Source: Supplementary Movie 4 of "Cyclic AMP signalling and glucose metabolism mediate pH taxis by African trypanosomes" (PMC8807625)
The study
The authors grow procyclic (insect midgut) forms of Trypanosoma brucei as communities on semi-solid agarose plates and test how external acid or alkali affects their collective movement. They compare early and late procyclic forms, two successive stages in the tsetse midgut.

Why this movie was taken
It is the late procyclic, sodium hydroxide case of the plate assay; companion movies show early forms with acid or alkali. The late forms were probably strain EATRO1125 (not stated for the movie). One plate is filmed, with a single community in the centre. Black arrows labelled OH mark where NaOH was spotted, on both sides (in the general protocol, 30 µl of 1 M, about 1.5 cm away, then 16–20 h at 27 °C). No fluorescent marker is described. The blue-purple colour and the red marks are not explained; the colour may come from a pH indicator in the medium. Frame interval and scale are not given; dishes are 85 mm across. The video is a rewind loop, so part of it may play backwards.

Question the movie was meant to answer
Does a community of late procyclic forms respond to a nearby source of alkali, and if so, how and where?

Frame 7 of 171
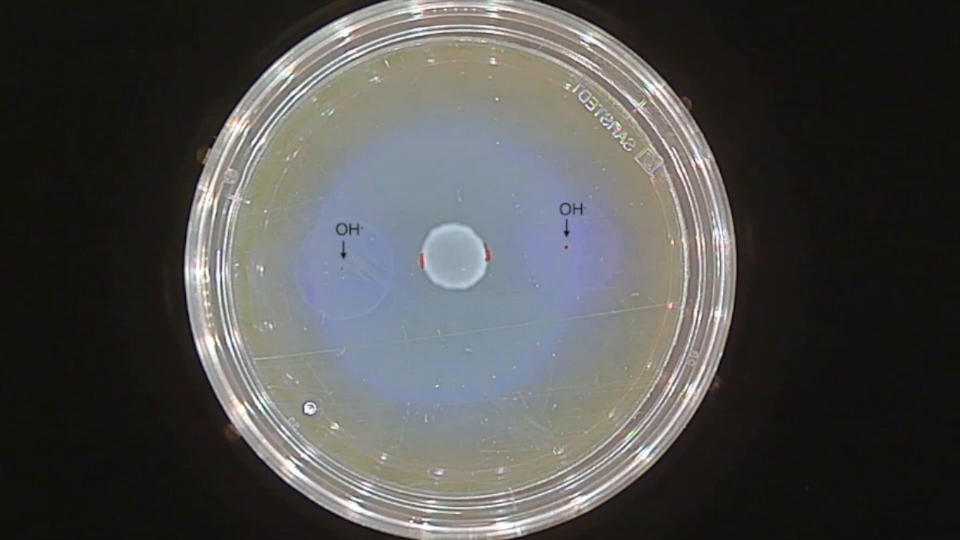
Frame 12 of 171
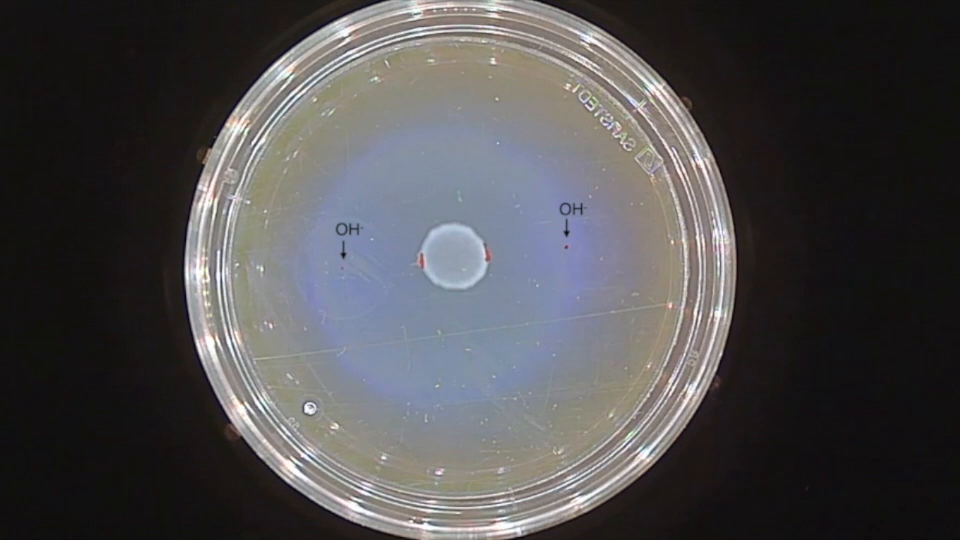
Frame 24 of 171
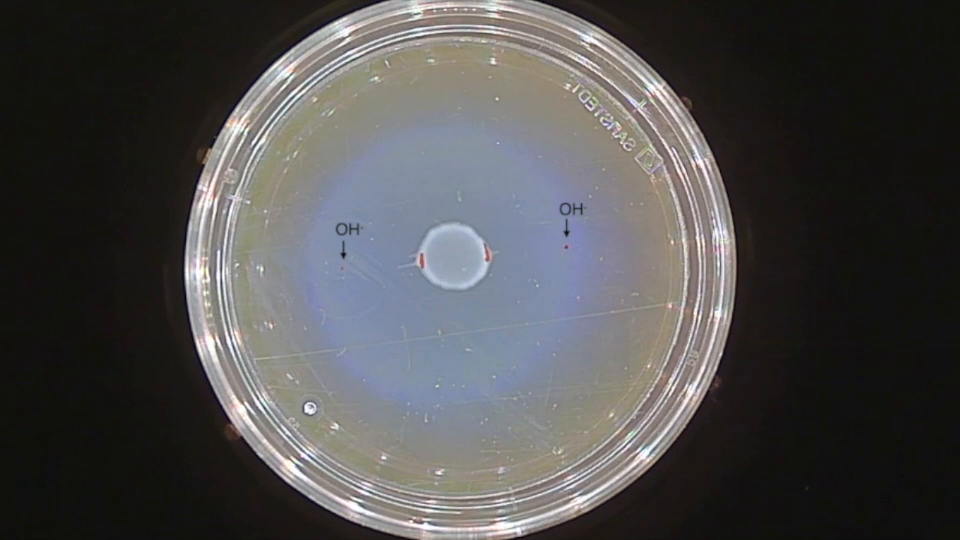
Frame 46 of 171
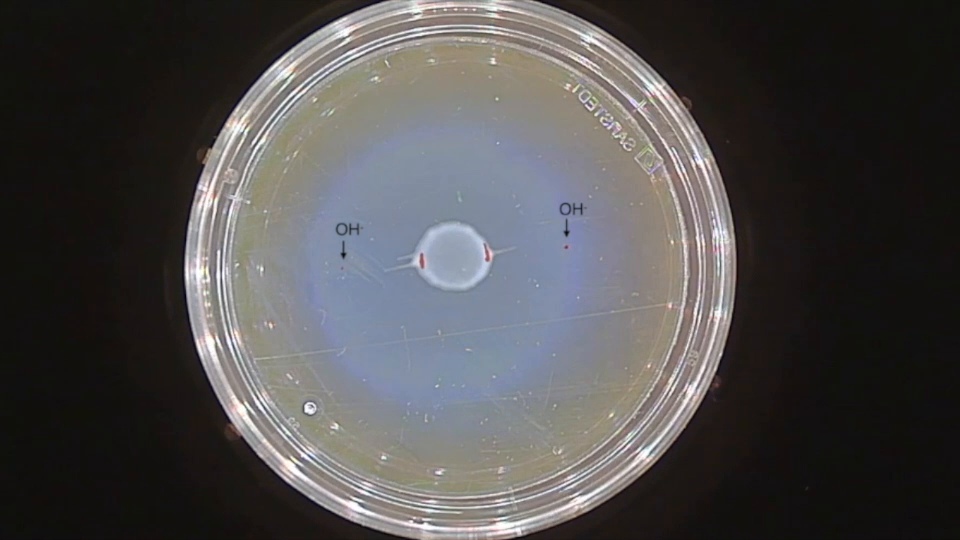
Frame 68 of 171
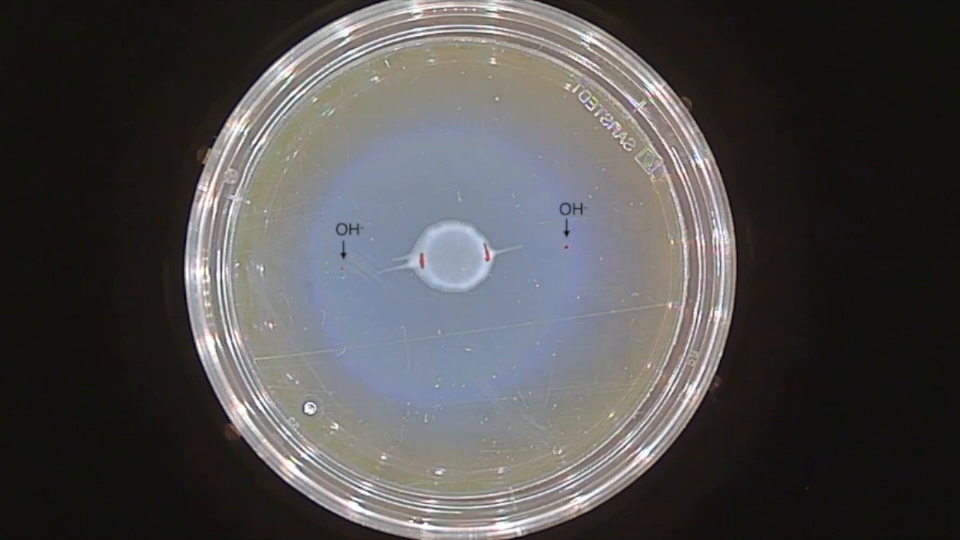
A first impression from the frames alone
Late procyclic parasites leave as narrow projections only toward the two alkali sources. Seen: after a round baseline, two projections leave the left edge and one leaves the right edge. None forms on the edges facing away. Known from other work: late procyclic communities do not normally form radial projections on plates. Inference: late forms may keep pH sensing and collective motility but lack a strong enough self-made gradient, so external alkali reveals a hidden ability. Two opposite sources argue against a chance one-sided drift. Sodium, osmotic change, added fluid and surface guidance are not excluded on this single plate.

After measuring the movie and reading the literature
Late-stage trypanosome colony sprouts only toward alkali
On one filmed plate, a colony of late insect-midgut trypanosomes sent out three thin streams of cells, all from the edges facing two drops of alkali, which is what the source paper already reports on three further plates.

Late procyclic trypanosomes, the stage that follows early procyclic forms in the tsetse midgut, do not normally spread as radial projections on agarose. Here one community is flanked by two drops of sodium hydroxide, about 12 mm from its edge if the plate is 85 mm wide. The needed controls, late forms with salt, water or nothing, and rotated sources, are not in any movie and could not be run.

The observation holds for this plate. Three of three projections leave the edges facing the drops, at 169, 179 and 353 degrees (z 46, 26, 31), for sources at 173.6 and 355.9; the far-facing rim just outside the community never exceeds z 2.4. Farther out, a z 6.1 bump at 276 degrees goes against this, but it is not joined to the rim. The main left projection begins at about frames 10-13, the others at about frame 22; main left and right reach about 38 and 28 px by frame 78. The later frames are a rewind and a replay.

Attraction to alkali explains this best. Two opposite sources answered at once argue against drift. The two main projections run nearly parallel and about 10 degrees off their sources, as surface guidance might produce; yet before migration no line is found on 0 of 3 exit paths, where the same test finds a visible scratch in 4 of 4 segments. It would miss a very faint groove. Movie 3 shows early forms turning to alkali.

The source paper already says this: late forms made a limited number of projections toward NaOH and none toward HCl, shown on 3 of 3 plates. The acid drop deals with added fluid, and a screen on migrating communities points to pH rather than sodium. The movie is cited beside the HCl statement although both its spots are labelled OH.

The first reader's mechanism is half supported. Retained alkali sensing and collective movement are the authors' conclusion. A weak self-made gradient is not: they hold that late forms are not repelled by acid, and late forms make a repellent. The movie measures neither.

One loose end concerns who migrates. The lifts are called GPEET-negative, but the enlarged Fig. 3c shows a faint GPEET-channel signal in the projections on all three plates (by eye). An early-like subset is possible, not shown.

The finding is real and is the paper's stated result.

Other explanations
1) Scratch or surface guidance, about 0.03. For: main left and right projections run nearly parallel (-12.8 and -13.7 degrees), about 10 degrees off their sources, and tilt the same way as a long scratch (-7.7 degrees). Against: on frames 1-7 the long scratch is detected in 4 of 4 segments (contrast 1.4-3.6, z 5.6-12.8), while 0 of 3 exit paths show a line (contrast at most 0.12, z at most 1.6). Limit: a much fainter line was found in only 1 of 2 segments, so a very faint groove would be missed. The second left projection points within 0.5 degree of its source. Intrinsic curvature is an alternative for the tilt (published: clockwise from above; early forms here also bend), but handedness and viewing side are unresolved.
2) Sodium, osmotic or fluid effect, about 0.02. Against: the HCl drop on the same plates gives no projection (3 of 3); non-sodium bases attract migrating forms. Not tested on late forms.
3) An early-like, GPEET-weak subset leads the projections, about 0.13. For: in Fig. 3c the GPEET channel looks slightly brighter in the projections than in the body on 3 of 3 plates, while EP is not brighter there, which argues against simple bleed-through (by eye). Against: the signal is very faint and the authors state that the cells are GPEET-negative. This concerns who migrates and does not exclude alkali attraction.
4) Image artefact: excluded; drift at most 0.05 px, lines grow beyond the red marks, which match the reference lines of Fig. 3a.

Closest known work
PMC8807625 (source, opened): same result, same movie, three more plates; nothing is left as new. PMC4214818 (opened, passages): late forms are consistently SoMo-negative without an external cue; no alkali test in the passages read. PMC7426175 (opened, passages): socially moving T. brucei are drawn to E. coli; the passages read do not concern late forms or pH. PMC2813273 (opened, word search only, no match). PMC9481589 (not opened, abstract opening only): CARP3 and adenylate cyclases at the flagellar tip.

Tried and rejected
Scratch at exit paths: 0 of 3 against 4 of 4 for the visible scratch (by eye). Drift: none. Automatic thresholding of the community failed, replaced by a radial edge fit. Drop-circle fits were poor (median residual 3-4 px), so marked spots were used, read from the high-pass image. First tip tracking of the second left projection lost it after frame 28 and was redone; the local-contrast test also fails for it. Treating frames 98-171 as a repeat: rejected, it is the loop. Bleed-through as the account of the faint GPEET signal, offered in my first draft, was weakened by the enlarged figure. No word match for handedness in PMC2813273.

